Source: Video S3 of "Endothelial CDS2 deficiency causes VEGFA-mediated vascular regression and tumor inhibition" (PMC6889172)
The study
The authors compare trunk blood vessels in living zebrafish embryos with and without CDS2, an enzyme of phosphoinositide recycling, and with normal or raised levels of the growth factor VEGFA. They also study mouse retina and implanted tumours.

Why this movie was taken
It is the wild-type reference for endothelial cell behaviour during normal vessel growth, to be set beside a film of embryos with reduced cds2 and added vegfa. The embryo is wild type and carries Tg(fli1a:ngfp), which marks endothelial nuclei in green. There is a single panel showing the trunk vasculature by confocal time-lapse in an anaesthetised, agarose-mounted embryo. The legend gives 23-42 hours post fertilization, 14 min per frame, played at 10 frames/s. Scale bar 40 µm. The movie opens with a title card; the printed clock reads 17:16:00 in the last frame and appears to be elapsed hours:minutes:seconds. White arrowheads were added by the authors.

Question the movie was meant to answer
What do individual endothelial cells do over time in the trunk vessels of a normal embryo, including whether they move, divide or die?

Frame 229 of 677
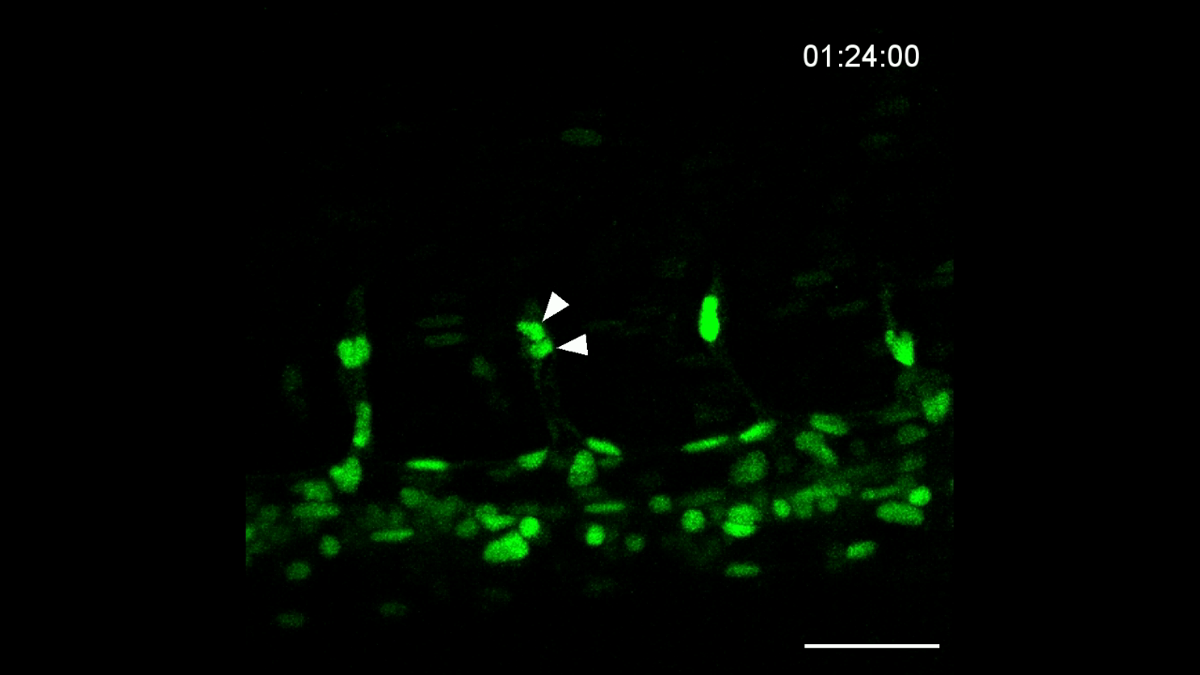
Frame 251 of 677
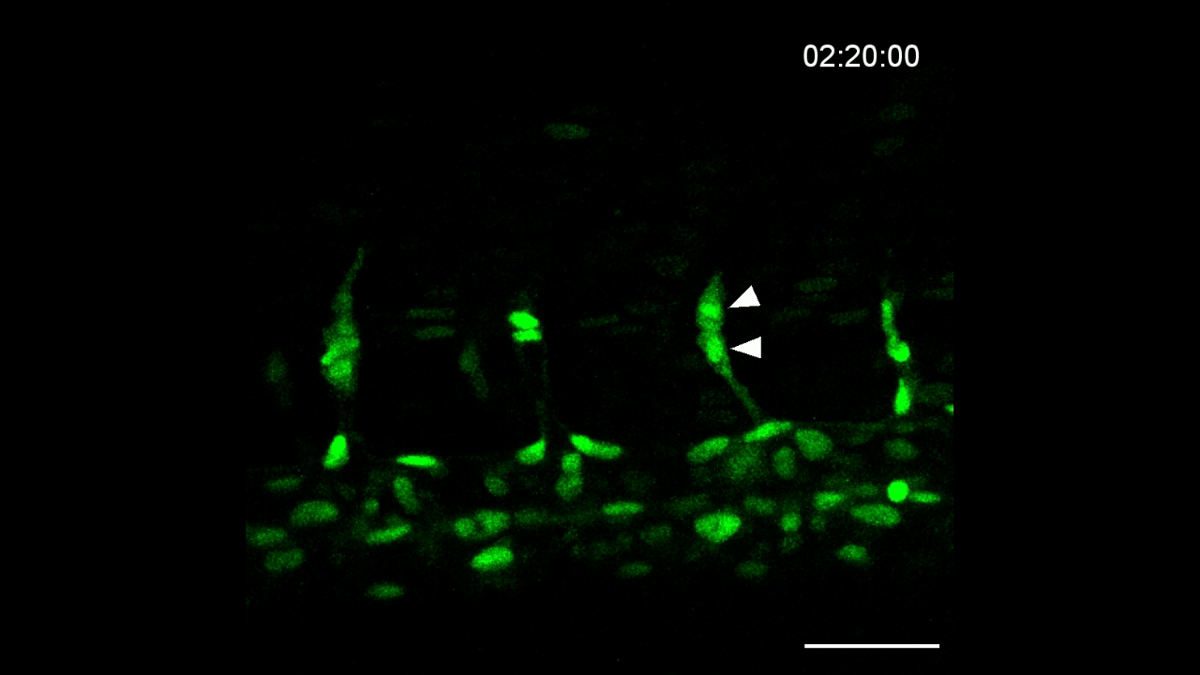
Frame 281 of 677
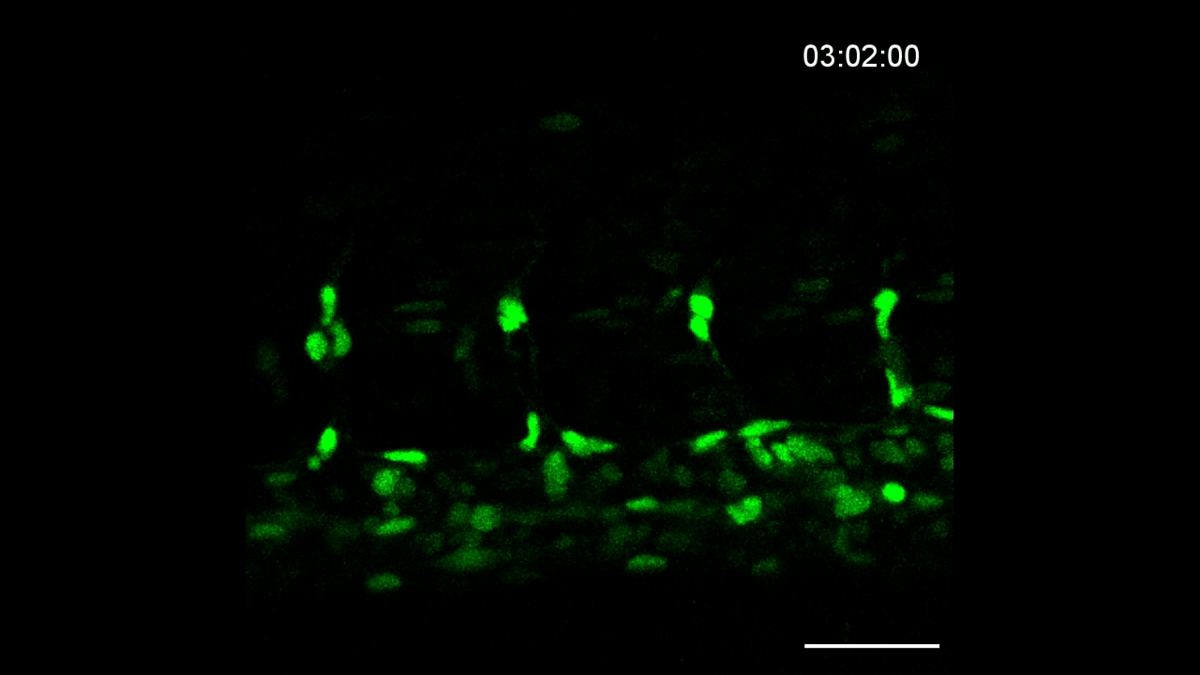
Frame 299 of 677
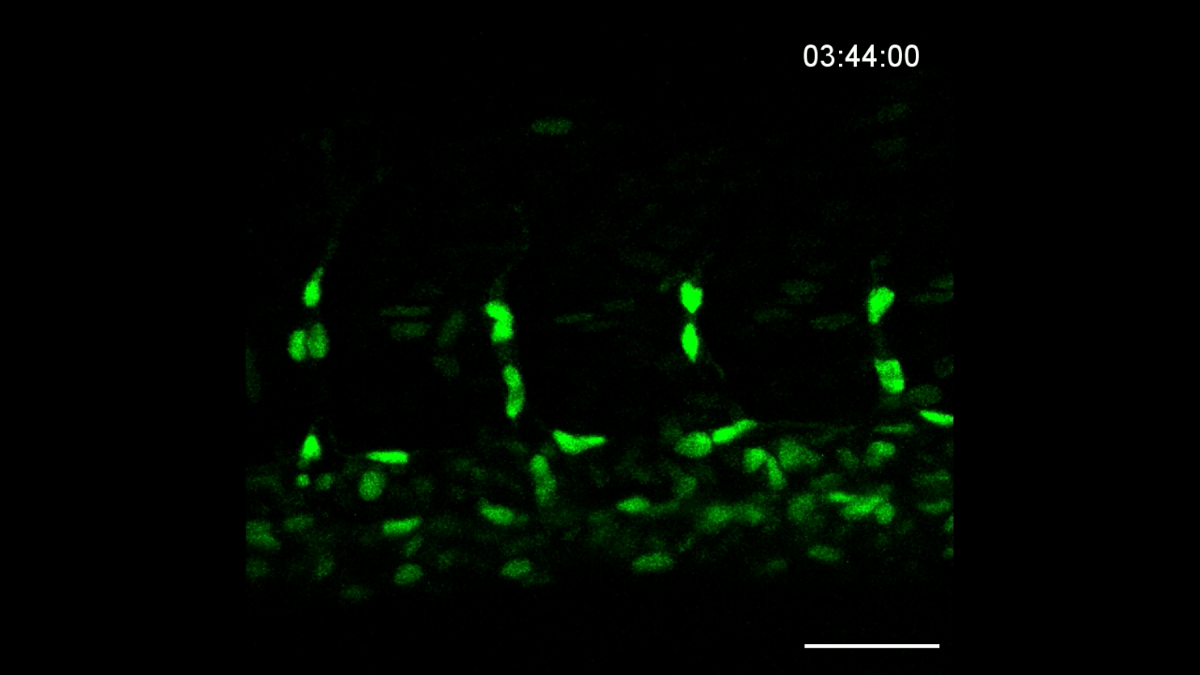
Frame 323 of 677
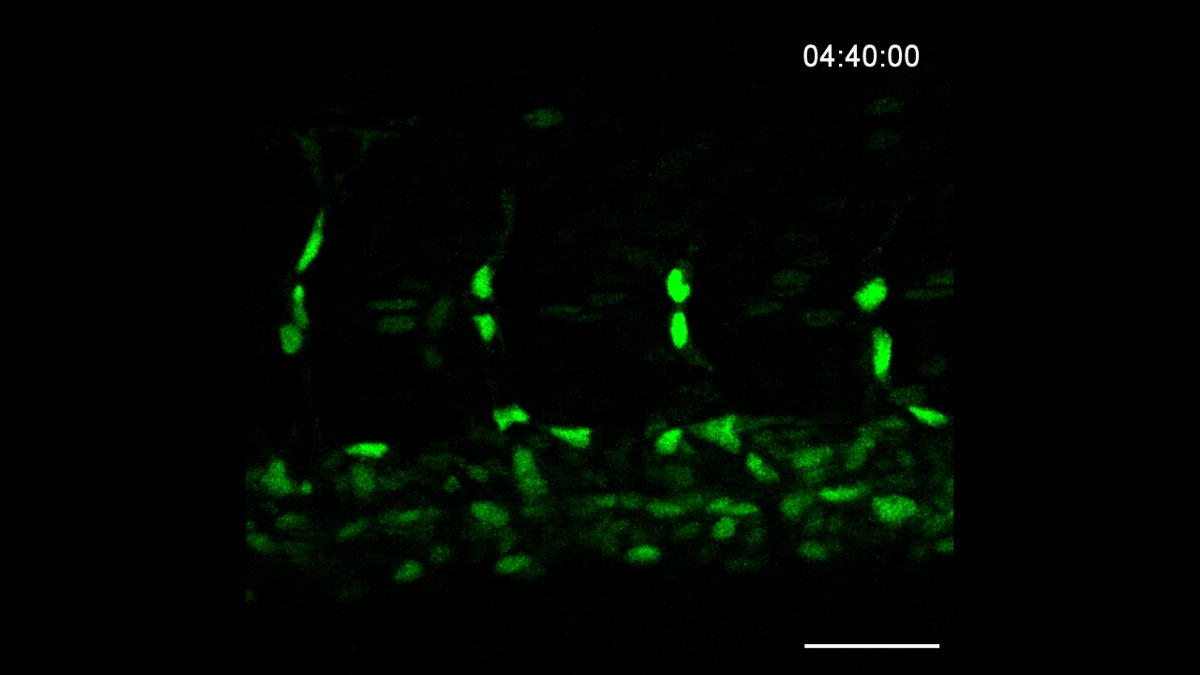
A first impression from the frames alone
Leaders divide at one shared mid-trunk height, and the trailing sisters stay parked there. Frames: all the leader divisions (second, third and probably first sprouts early, the fourth at 07:42) occur roughly 30-40 µm above the aortic roof, although they are hours apart. After leaders two to four move dorsally, their trailing sisters stay in one row at nearly the same mid-trunk level until 17:16, allowing for trunk growth. Horizontally elongated dim nuclei lie at a similar level between the vessels. Inference: a landmark, probably the horizontal myoseptum, may pause the leader, coincide with its division and hold one daughter. A chance coincidence of cell-cycle timing is the main alternative.

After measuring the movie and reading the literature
Leading vessel cells divide mid-trunk, leaving one daughter
In one normal zebrafish embryo, four of four leading vessel cells divided 31-43 µm above the main artery, and in the three pairs that could be followed one daughter went on to the top while the other ended within about 10 µm of a mid-trunk row of nuclei (two of three stayed close to it throughout); this behaviour is already described in print.

What cannot be tested comes first. There is one embryo, no muscle or myoseptum marker and no second film of normal sprouting, so any cause is untested. The account below is of four sprouts only.

In a zebrafish embryo the trunk arteries grow up from the aorta, led by one cell. The first reader noted that leaders divide at one height and that one daughter stays there. As a description this holds, with limits. With the local aortic roof as zero, 4 of 4 leader mitoses fall at 34, 31, 33 and 43 µm, the last more than five hours after the others and 9-12 µm higher; the full path is about 96-110 µm. All four lie within 5 µm of a row of dim flat nuclei. Nuclear GFP floods the cell, then two nuclei appear.

In 3 of 3 pairs that could be followed, one daughter travels to the dorsal vessel and its sister ends 5-10 µm above the row. "Parked" is fair for 2 of 3: sister 2 wandered to 24 µm above the row and came back. Against the roof, sisters 2 and 3 rose by more than the trunk grew. Upper daughters left within half an hour in sprout 4, but only after about 3 h or more in sprouts 2 and 3.

Leader 4, the only one seen to arrive, held within about 4 µm for about 4.2 h before dividing. The others were already near the level at the first frame. If leaders spend hours there, mitosis will usually occur there, whatever sets its timing. The film therefore gives no independent evidence that the level triggers division. Nor is it a simple barrier: one follower in sprout 4 appears to slide past the staying sister and divides at 72.5 µm. The row fits the horizontal myoseptum, but that is inference.

The other movies show later or mutant vessels and cannot test this. The source text, Fig. 1 and Fig. S1 give neither division height nor sister position; Figs 2-7 and S2-S8 were not opened.

The nearest paper I opened, PMC8412281, states that the leading angioblast typically divides on reaching the horizontal myoseptum and that a single daughter migrates on to form the DLAV, citing older work. That is the central observation. PMC4610218 calls division in these arteries stochastic. The finding is real but already known. What remains is small: positions of three sisters over about 9-16 h, and one passing cell.

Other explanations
1. Shared height follows only from the dwell; division time is independent of it (about 60%, compatible with the description above). For: leaders 1-3 are near this level from time zero and leader 4 for about 4 h, so mitosis at a random moment would usually fall there; PMC4610218 says these cells divide stochastically. Against: nothing direct; no formal residence-time test was possible with one observed arrival.
2. The sister stays because of unequal division or tip/stalk signalling, not the landmark (about 50%, may act together). For: a follower passes the same level; Costa et al. 2016 (title seen in a reference list only; content recalled). Against: sisters 3 and 4 keep close to one row.
3. Chance alignment of four cells (about 5%). Against: the spread is small against a 96-110 µm path, and the literature calls this typical.
4. Artefact of drift, tilt or display (under 5%). The embryo drifts and tilts, but heights use the local roof and row, and GFP release and paired nuclei are visible.

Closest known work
Nearest: PMC8412281 (Watterston et al. 2021, Sema3fb), opened by keyword passages: "Once the leading angioblast reaches the horizontal myoseptum, it typically divides and a single daughter cell migrates dorsally to form the DLAV", citing Lamont 2009, Lawson & Weinstein 2002 and Childs 2002 (not opened). Same: fli1a:nEGFP line, vessel, level, division, one daughter moving on; lead cell 44-55 µm from the aorta at 25-26 hpf. Differs: in the passages read there is no long follow-up of the staying sister. Left as new: only numbers for three sisters over about 9-16 h and one passing follower.
PMC4610218, opened by passages: tip- and stalk-cell mitosis in segmental arteries, division called stochastic; no level given in what I read.
PMC3471071: division counts per ISV and stalk potential; no myoseptum match. PMC4720519: Ca2+ in tip and stalk cells; no relevant passage seen. PMC6581738: cites Costa et al. 2016; no myoseptum match seen. Costa et al. itself was not opened (two guessed ids, PMC6485462 and PMC5548250, not in the collection).

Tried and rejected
Automatic roof detection by intensity profile was unreliable (jumped from 454 to 502 px for sprout 2), so hand-read roof nuclei were used. Sprout 1 at 5:36-6:04 was tried as a leader-lineage division near the DLAV, which would count against the shared height: the zoom shows one nucleus deforming and re-forming, though an extra blob at 5:50 leaves some doubt. Sprout 4's dumbbell at 2:20 was tried as an earlier division and rejected likewise. Searches did not return Costa et al..

